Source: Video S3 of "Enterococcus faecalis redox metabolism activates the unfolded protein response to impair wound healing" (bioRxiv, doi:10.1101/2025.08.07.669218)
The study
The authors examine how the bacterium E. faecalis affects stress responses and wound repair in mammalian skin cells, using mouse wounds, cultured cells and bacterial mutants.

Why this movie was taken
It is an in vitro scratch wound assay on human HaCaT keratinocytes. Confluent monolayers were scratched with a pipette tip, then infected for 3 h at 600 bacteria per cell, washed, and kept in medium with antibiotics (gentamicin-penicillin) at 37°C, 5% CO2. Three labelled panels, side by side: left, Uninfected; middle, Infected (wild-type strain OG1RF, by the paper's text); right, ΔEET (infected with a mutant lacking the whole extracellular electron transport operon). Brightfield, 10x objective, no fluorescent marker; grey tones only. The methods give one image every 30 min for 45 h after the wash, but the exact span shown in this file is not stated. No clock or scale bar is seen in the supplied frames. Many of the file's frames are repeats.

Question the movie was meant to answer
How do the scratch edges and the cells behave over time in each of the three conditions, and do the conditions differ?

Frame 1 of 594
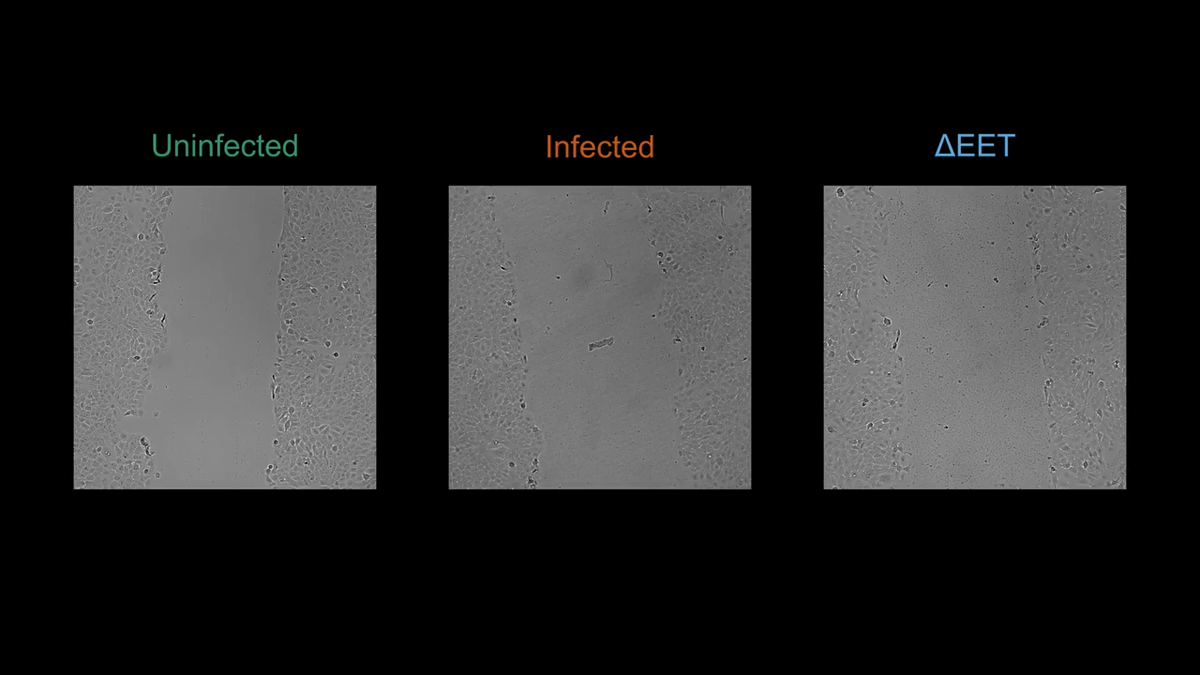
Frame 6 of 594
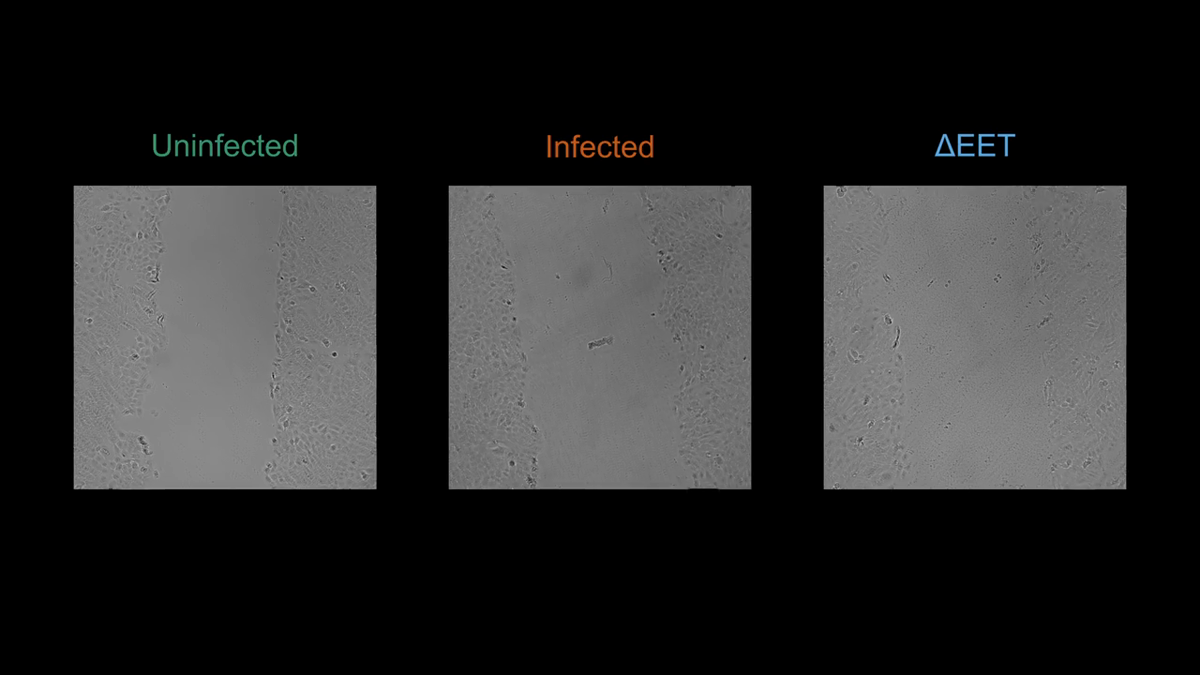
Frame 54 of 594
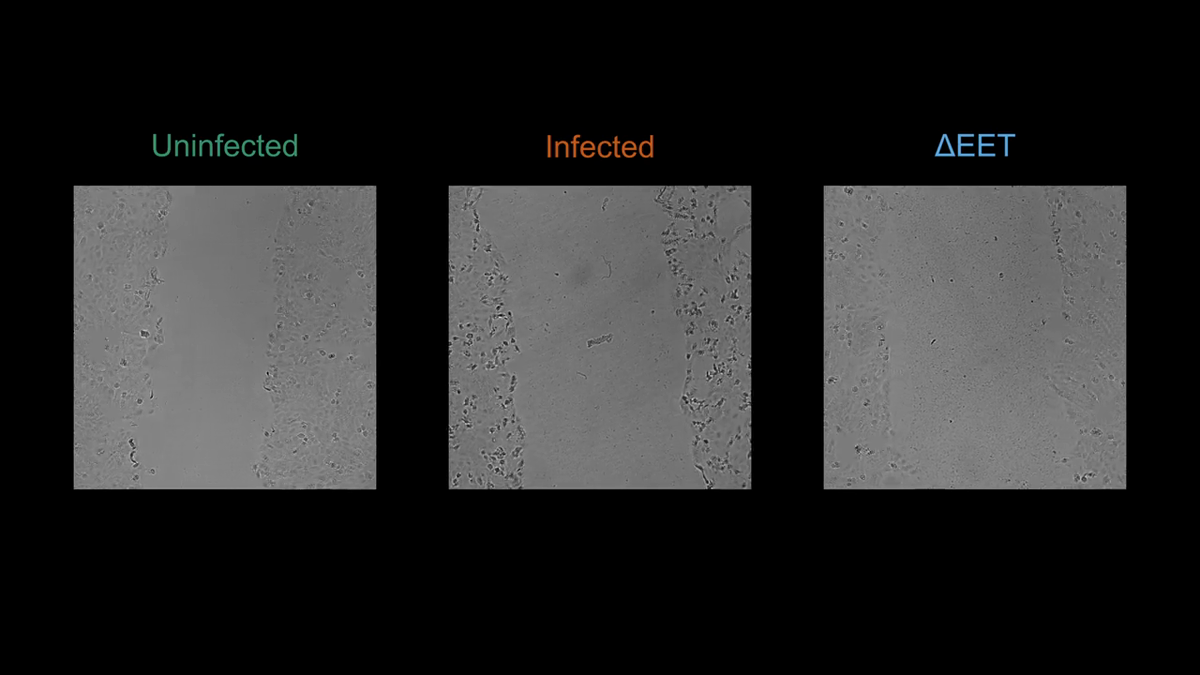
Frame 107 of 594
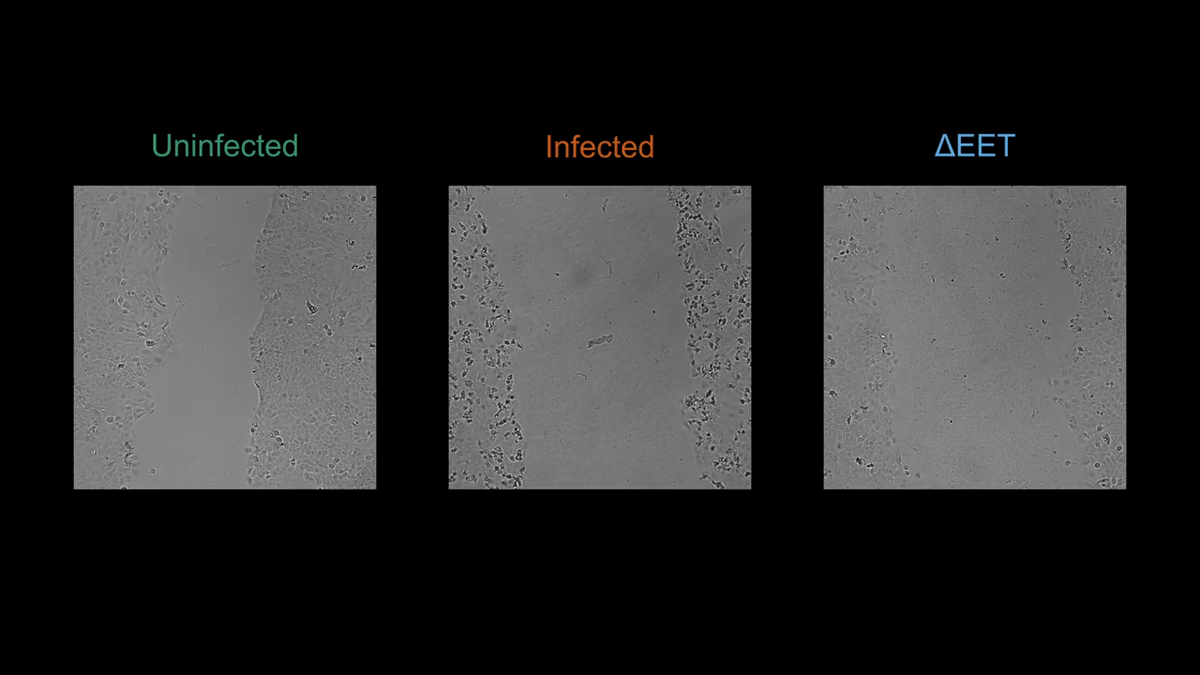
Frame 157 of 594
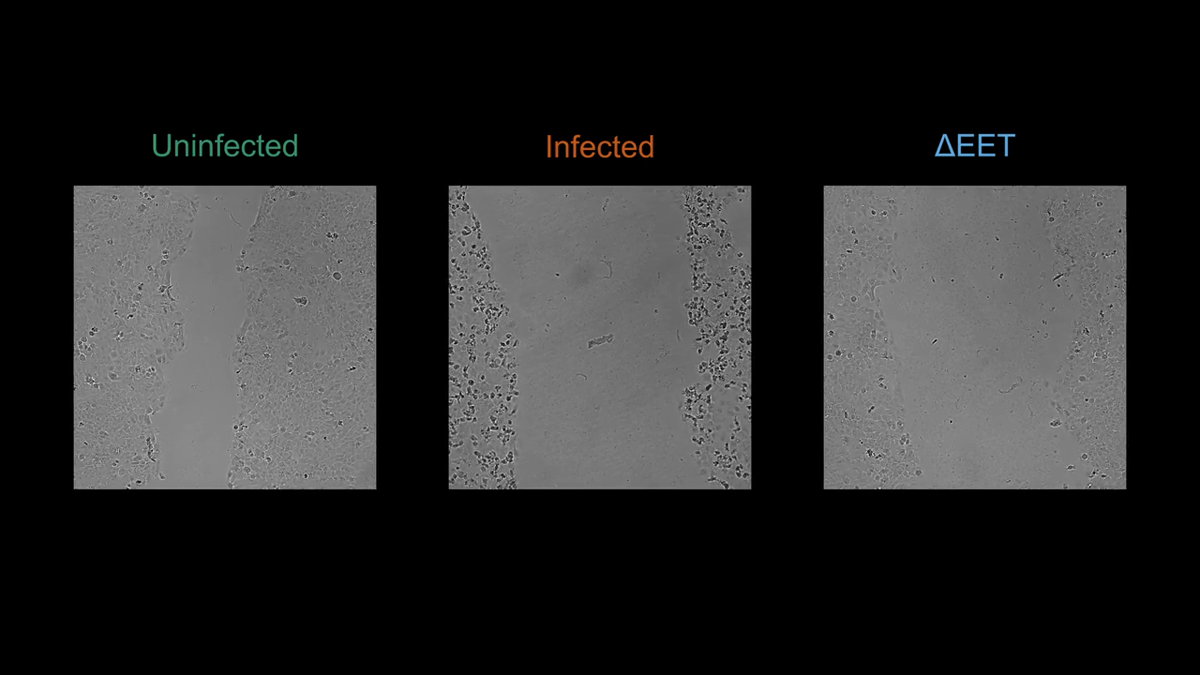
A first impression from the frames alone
The wild-type-infected sheet collapses abruptly on both flanks, within a few images. Seen: the keratinocytes are still sheet-like at frame 9. At frame 18 dark lines and angular cells mark the margins and parts of the right flank, and by frame 26 both flanks are dark, contracted cells joined by strands. This is earlier and steeper than 'by about 4 h'. At about 49 images over 301 frames, the change takes only about three images, or roughly 1 to 2 h at the stated 30 min interval. Inference: a near-synchronous collapse after the wash suggests the cells cross a shared threshold, such as oxidant or energy failure, loss of junctional calcium, or a contractile wave, instead of dying independently one by one. Frame 18 hints that free edges fail slightly before the interior.

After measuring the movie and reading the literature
Infected skin-cell sheet contracts soon after bacterial removal
Within about two hours of the first image after normal E. faecalis is washed away, many (not all) skin cells shrink into dark clumps at the same time on both sides of the scratch, and this happened too in the one field where the stress enzyme IRE1 was blocked, but in none of 11 fields that were uninfected, drug-treated without bacteria, or exposed to the electron-transport mutant.

Healthy keratinocytes beside a scratch stay flat and then crawl. In the wild-type-infected panel, during the second to fifth images, many cells on both sides shrink, darken, become angular and pull open small holes, leaving strands. Dark-cell area rises from 0.9-1.2% to 4.0% and then levels off. The 10-90% rise takes about 1.5 h, and the flanks follow almost the same curve. Gap debris keeps its contrast, so refocusing is not the cause.

The observation stands with two corrections. It is not the whole sheet: 70 of 282 tiles had no onset by image 9, and the tile test itself is noisy, scoring 61 of 279 mutant tiles early against 181 of 282 wild-type. Dark cells also keep accumulating. And free edges do not fail first: onset does not depend on distance from the edge within these narrow flanks.

Across movies the early rise appears in 4 of 5 distinct wild-type fields without catalase, strongly in three, weakly in one, and is absent from the peroxide-supplemented one. It appears in 0 of 11 distinct fields without wild-type bacteria. Videos S1 and S4 reuse fields and add nothing independent.

Cause is untested. The nearest available test, catalase in Video S6, came out against a simple oxidant account: wild type with peroxide and catalase contracts as much as wild type in medium (both 1.46-fold), and peroxide alone gives no step in uninfected cells. What the movies do show is dependence on the EET operon (0 of 3 mutant fields) and contraction in the single IRE1-inhibitor field, about 20 minutes later than DMSO and to a lower plateau. The paper plots less edge retraction with the inhibitor, and some early negative closure with the mutant too, so darkening and retraction are not the same readout.

I favour a delayed response to an EET-dependent dose received by all cells in the common 3 h exposure; no wave is needed, though a fast one is not excluded. Trypan-blue data, about 10% at 24 hpi, argue against immediate lysis. Bacteria die in the same window, but the mutant dies equally.

The paper reports retraction by 6 hpi, and proposes apoptosis or ferroptosis. Its curves are sampled every 3 h and its image panels every 6 h, so the event is not resolved. Related scratch retraction is known for group A Streptococcus and peroxide-mediated keratinocyte death for E. faecalis. This is a new case of a known kind. The deciding test: catalase, ROCK, ferroptosis and IRE1 inhibitors added only after the wash, with minute-scale imaging and a death dye.

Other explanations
(a) 15%: material from bacteria killed by antibiotics. For: CFU fall from about 10^7 to 10^3 per ml at 4-5 hpi (Fig. S3D), the same window. Against: dEET bacteria die equally, without the step in 3 of 3 fields.
(b) 12%: early regulated death (the authors' apoptosis or ferroptosis). For: shrinkage, lipid oxidation. Against: only about 10% dye uptake at 24 hpi. Movie correlation cannot tell living from dead. No dye or ferrostatin test exists.
(c) 6%: a contractile or calcium wave. For: modest clustering of neighbours. Against: equal flanks, no edge gradient; a wave faster than 30 min is untested.
(d) 4%: wash, medium or temperature. Against: 11 of 11 non-WT fields do not show it.
(e) 3%: refocus or first-image shift. Against: gap-debris contrast is constant after image 2 while outlines change.

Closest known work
Nearest: PMC12810646 (opened in part), the published source: same retraction by 6 hpi and ferroptosis proposal. Left as new: the kinetics, matching flanks, mosaic, and persistence of contraction in one IRE1i field.
PMC12838318 (opened in part): E. faecalis H2O2 causes apoptosis of oral keratinocytes, blocked by catalase; plate readouts up to 24-48 h, no live contraction in the passages read.
PMC8230121 (opened in part): group A Streptococcus retracts a keratinocyte scratch edge in live imaging, not through cytotoxicity; needs plasminogen/streptokinase, bacteria present.
PMC5549984 (opened in part): medium from macrophages with E. faecalis reorganises colon epithelium by 18 h, protease-dependent; E. faecalis alone does not.
PMC3909332 (opening only): streptococcal H2O2 and epithelial death.

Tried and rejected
Refocus and drift as cause. Edge-first spread. Automated gap area: rose in dEET too (0.42 to 0.56) and was not trusted for retraction. Image-to-image correlation as a live/dead test: affected by focus, cannot separate them. S6 as a clean oxidant test: the shape metric does not follow the catalase arms; panels begin with unequal debris. Search for contraction literature gave only general papers.

